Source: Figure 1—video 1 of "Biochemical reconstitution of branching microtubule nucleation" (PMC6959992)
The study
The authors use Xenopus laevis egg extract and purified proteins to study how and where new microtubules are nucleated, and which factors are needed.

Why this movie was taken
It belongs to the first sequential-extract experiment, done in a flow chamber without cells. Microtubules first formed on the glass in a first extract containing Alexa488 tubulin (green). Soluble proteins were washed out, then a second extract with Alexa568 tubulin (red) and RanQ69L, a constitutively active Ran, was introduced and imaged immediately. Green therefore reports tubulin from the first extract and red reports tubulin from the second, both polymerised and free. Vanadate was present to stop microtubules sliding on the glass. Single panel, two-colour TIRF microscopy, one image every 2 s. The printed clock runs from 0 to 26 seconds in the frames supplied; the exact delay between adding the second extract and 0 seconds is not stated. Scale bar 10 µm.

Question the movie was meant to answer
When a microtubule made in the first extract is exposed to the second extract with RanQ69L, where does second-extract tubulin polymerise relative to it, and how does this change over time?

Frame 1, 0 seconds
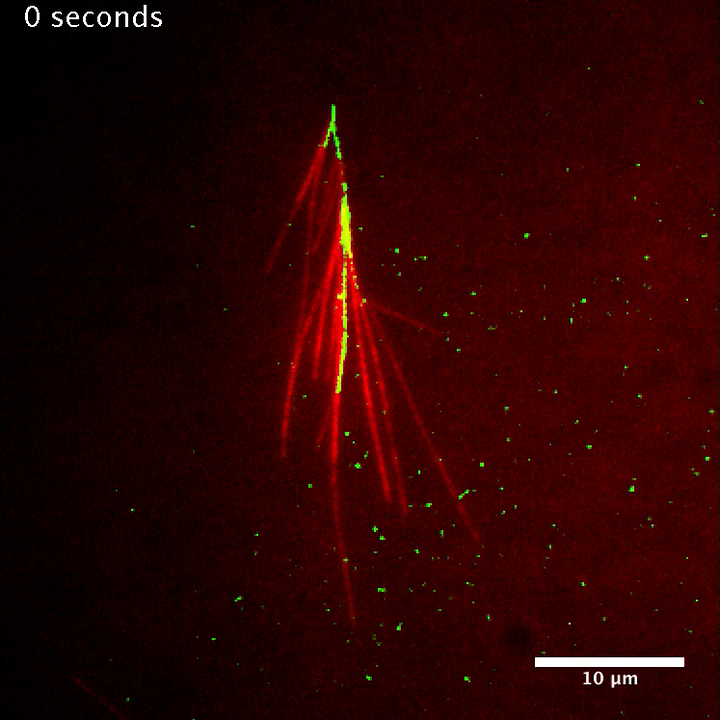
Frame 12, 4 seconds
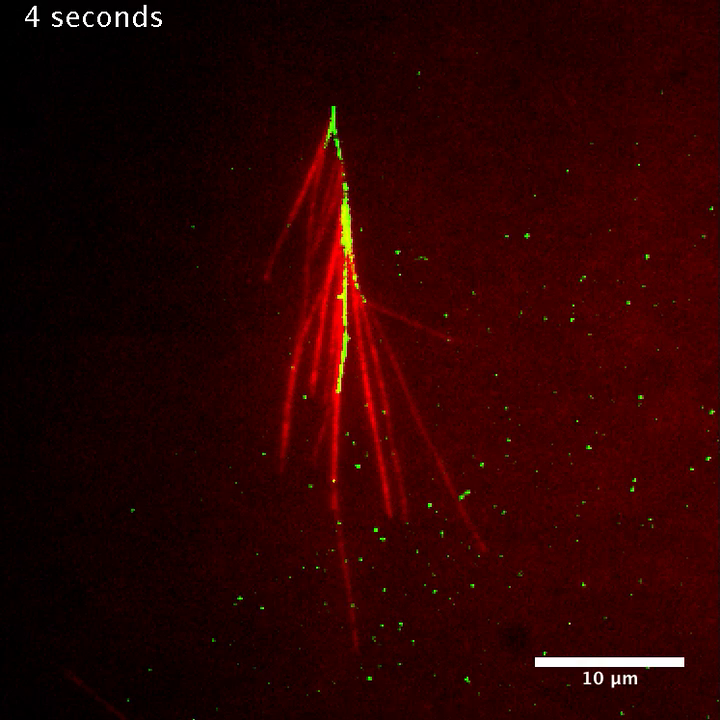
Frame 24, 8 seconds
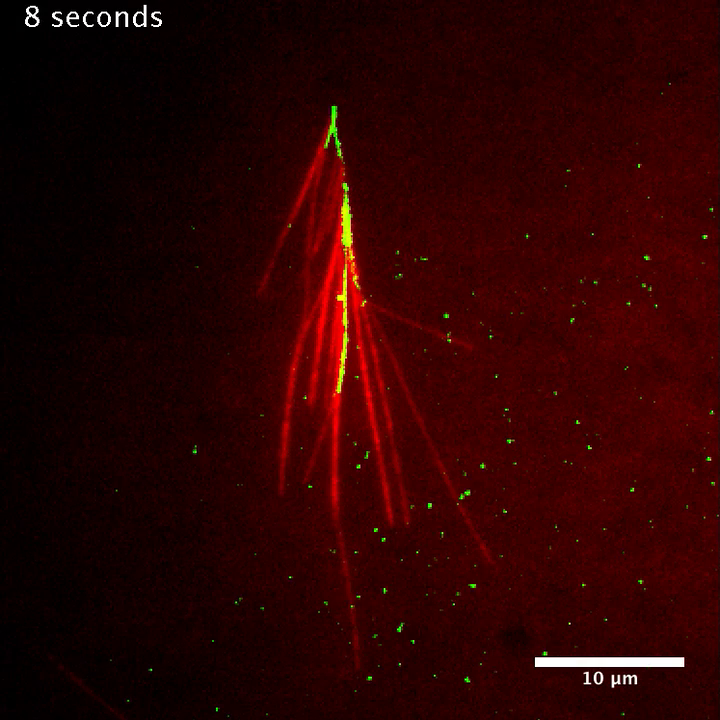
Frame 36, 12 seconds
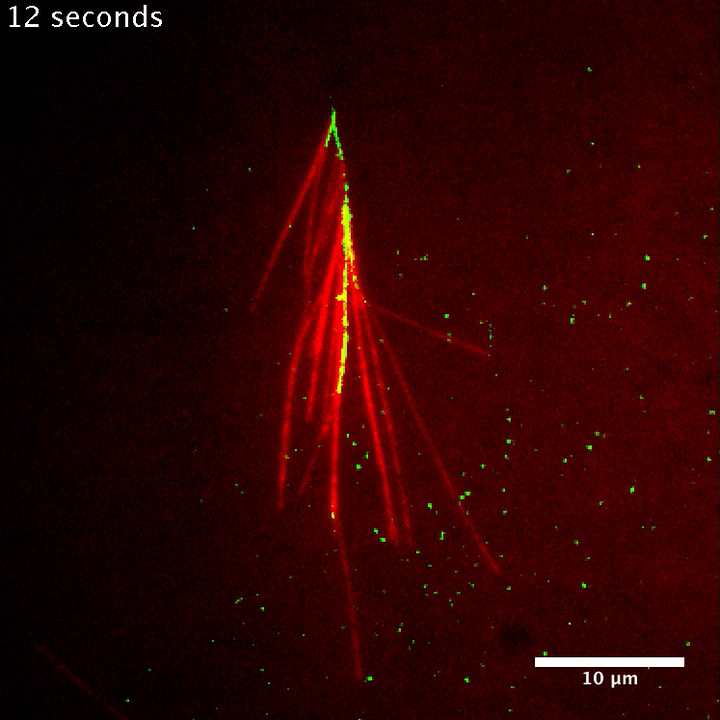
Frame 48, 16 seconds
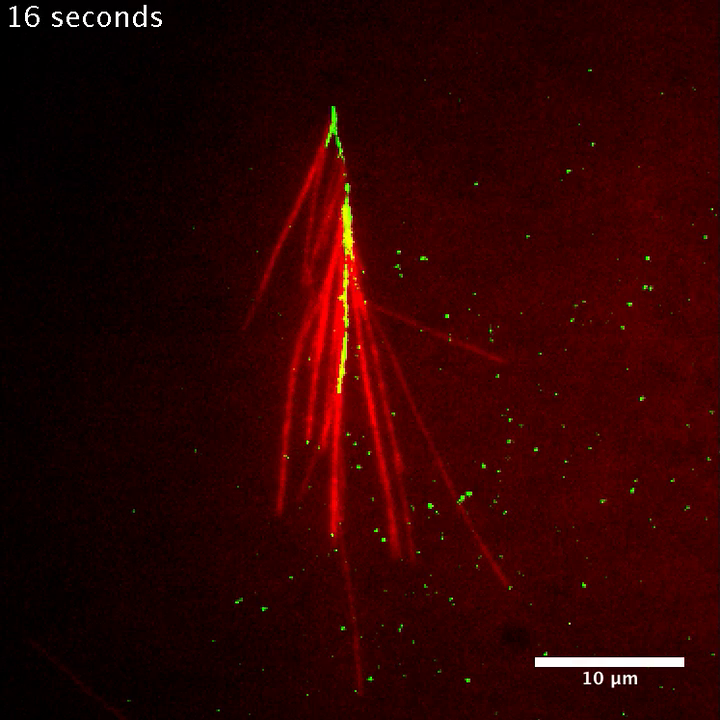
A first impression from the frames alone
Fresh second-extract walls give rise to no visible branch outside the mother's bundle. Seen: about ten Alexa568 daughters present several micrometres each of bare wall, and the total grows through the movie. In 26 s no filament is seen starting from that exposed wall. The follower microtubules (axial path, outer opposite-side neighbour, thin daughter) show a leading end but no trailing end outside the bundle, and the late side filament emerges beside first-extract polymer. Inference: the older lattice region may be a better template than new lattice in the same RanQ69L extract, because factors were already deposited from the first extract, because lattice age matters, or because new walls need a lag to load factors. This separates two readings the notes leave merged: repeated branching everywhere, or a fan fed from one old region. The alternative is a short observation with too few expected events, or branches at near-zero angle hidden on their mothers.

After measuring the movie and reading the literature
One fresh microtubule wall probably did sprout
The newly made microtubules were said to sprout nothing outside the central bundle, but one of three walls clean enough to measure gains a short, lengthening stretch of extra filament at about 20 seconds, so the claimed absence does not hold.

The first reader saw a fan of red daughters growing from a green mother and noted that no filament starts from exposed red wall in 26 s. The comparison behind that idea cannot be made here: births inside the saturated bundle cannot be counted, so the mother has no measured rate. The absence itself probably does not hold either.

Much of the description survives. Followers on the outer daughters run out from the crowded base, with no trailing end resolved outside it. A fork on the second right daughter looks like a wall branch but is an older follower peeling away. The side filament, called late, is already several micrometres long in frame 1.

Three walls are clean, one-filament walls. On one of them, the thin right daughter, a short red segment appears from about 20 s, 11.3 um along, with bare wall on both sides. Its proximal edge stays put while its distal edge moves from 12.5 to 13.6 um between 22 and 26 s, whichever baseline is used. A 1 um window rises by 161-207 units there, against at most 58 elsewhere on that wall. Green signal does not account for it.

Some measurements weaken this. The stretch was already bright, so the gain is about 0.6-0.8 of the local filament. Its texture tracks the earlier texture, as a wall moving toward the glass might. The signal dips at 26 s, its front moves faster than the parent tip, and no fork is resolved. Nothing lies beside the wall beforehand, which argues against landing but does not exclude it. I put new polymer at 0.8 and nucleation on the wall at 0.65.

Either way the null is weak. The 2019 study of branched networks in this kind of extract reports a median branch angle of 0 degrees, no first branches within 2.1 um of the plus end, and most 5-15 um behind it. Shallow branches hide on their parents. Its fitted rates predict 0.6-0.9 births on the three walls: one is ordinary, and so is zero.

Of the suggested causes, preloading from the first extract is disfavoured, since extract without RanQ69L leaves no branching activity. A loading lag favouring older lattice is published but was not measured here. In the purified system the source finds no lattice signature.

The other two movies lack soluble factors in the final step and are not matched tests. No source figure scores this. The observation as written is not confirmed, and what remains is known.

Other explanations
(1) Preformed filament landing parallel on the daughter: about 0.15. For: free filaments exist in the field, and the source shows landing in its purified assay. Against: flanks of the site stay at background, 64-71 units, from 12 to 26 s, and the signal lengthens from one fixed edge. (2) Wall dipping toward the glass, or an aggregate: about 0.17. For: rise is less than one local filament, texture is preserved, amplitude falls at 26 s. Against: wall on both sides is unchanged, and the distal edge advances while the proximal one stays. (3) Green bleed-through: under 0.03. (4) First-extract lattice intrinsically better: not shown; the mother's rate has no measured value. (5) Factors preloaded from the first extract: disfavoured. It lacked RanQ69L, and the source's control extract without RanQ69L gave only plus-end extension, though that control also had Taxol and nocodazole steps. (6) Lattice age or loading lag: plausible and already published, but not measured here.

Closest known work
PMC6519983 (opened): nearest. Same kind of RanQ69L and vanadate Xenopus extract; older-lattice bias, no first branches within 2.1 um of the plus end (n = 381), most 5-15 um behind it, median angle 0 degrees (n = 339), TPX2 before augmin/gamma-TuRC; recursive branching is modelled. Differs: no first-extract versus second-extract wall comparison in intact extract. Left as new here: nothing; one possible event that fits that study. PMC6959992 (opened, source). PMC6959987, PMC6959270, PMC10881172: abstracts only; none describes this comparison.

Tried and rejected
The fork on the second right daughter was first taken as a fresh-wall branch; kymographs show an older follower splaying off. Upper-left daughter brightening at 8-11 um judged a follower from the base. Late broadening beside the axial path and the splayed tip of the first right daughter touch other filaments, so origins are unresolved. A check's "MT" unit for the thin daughter (331) was set too near the bundle, and was replaced by the same-pipeline comparison in a check. Texture as a test of new filament versus dipping wall was inconclusive and leans slightly toward dipping. Script failures: a check (rerun as 13); third movie in a check (viewed in 28). Expected counts borrow rates from another preparation: order of magnitude only.

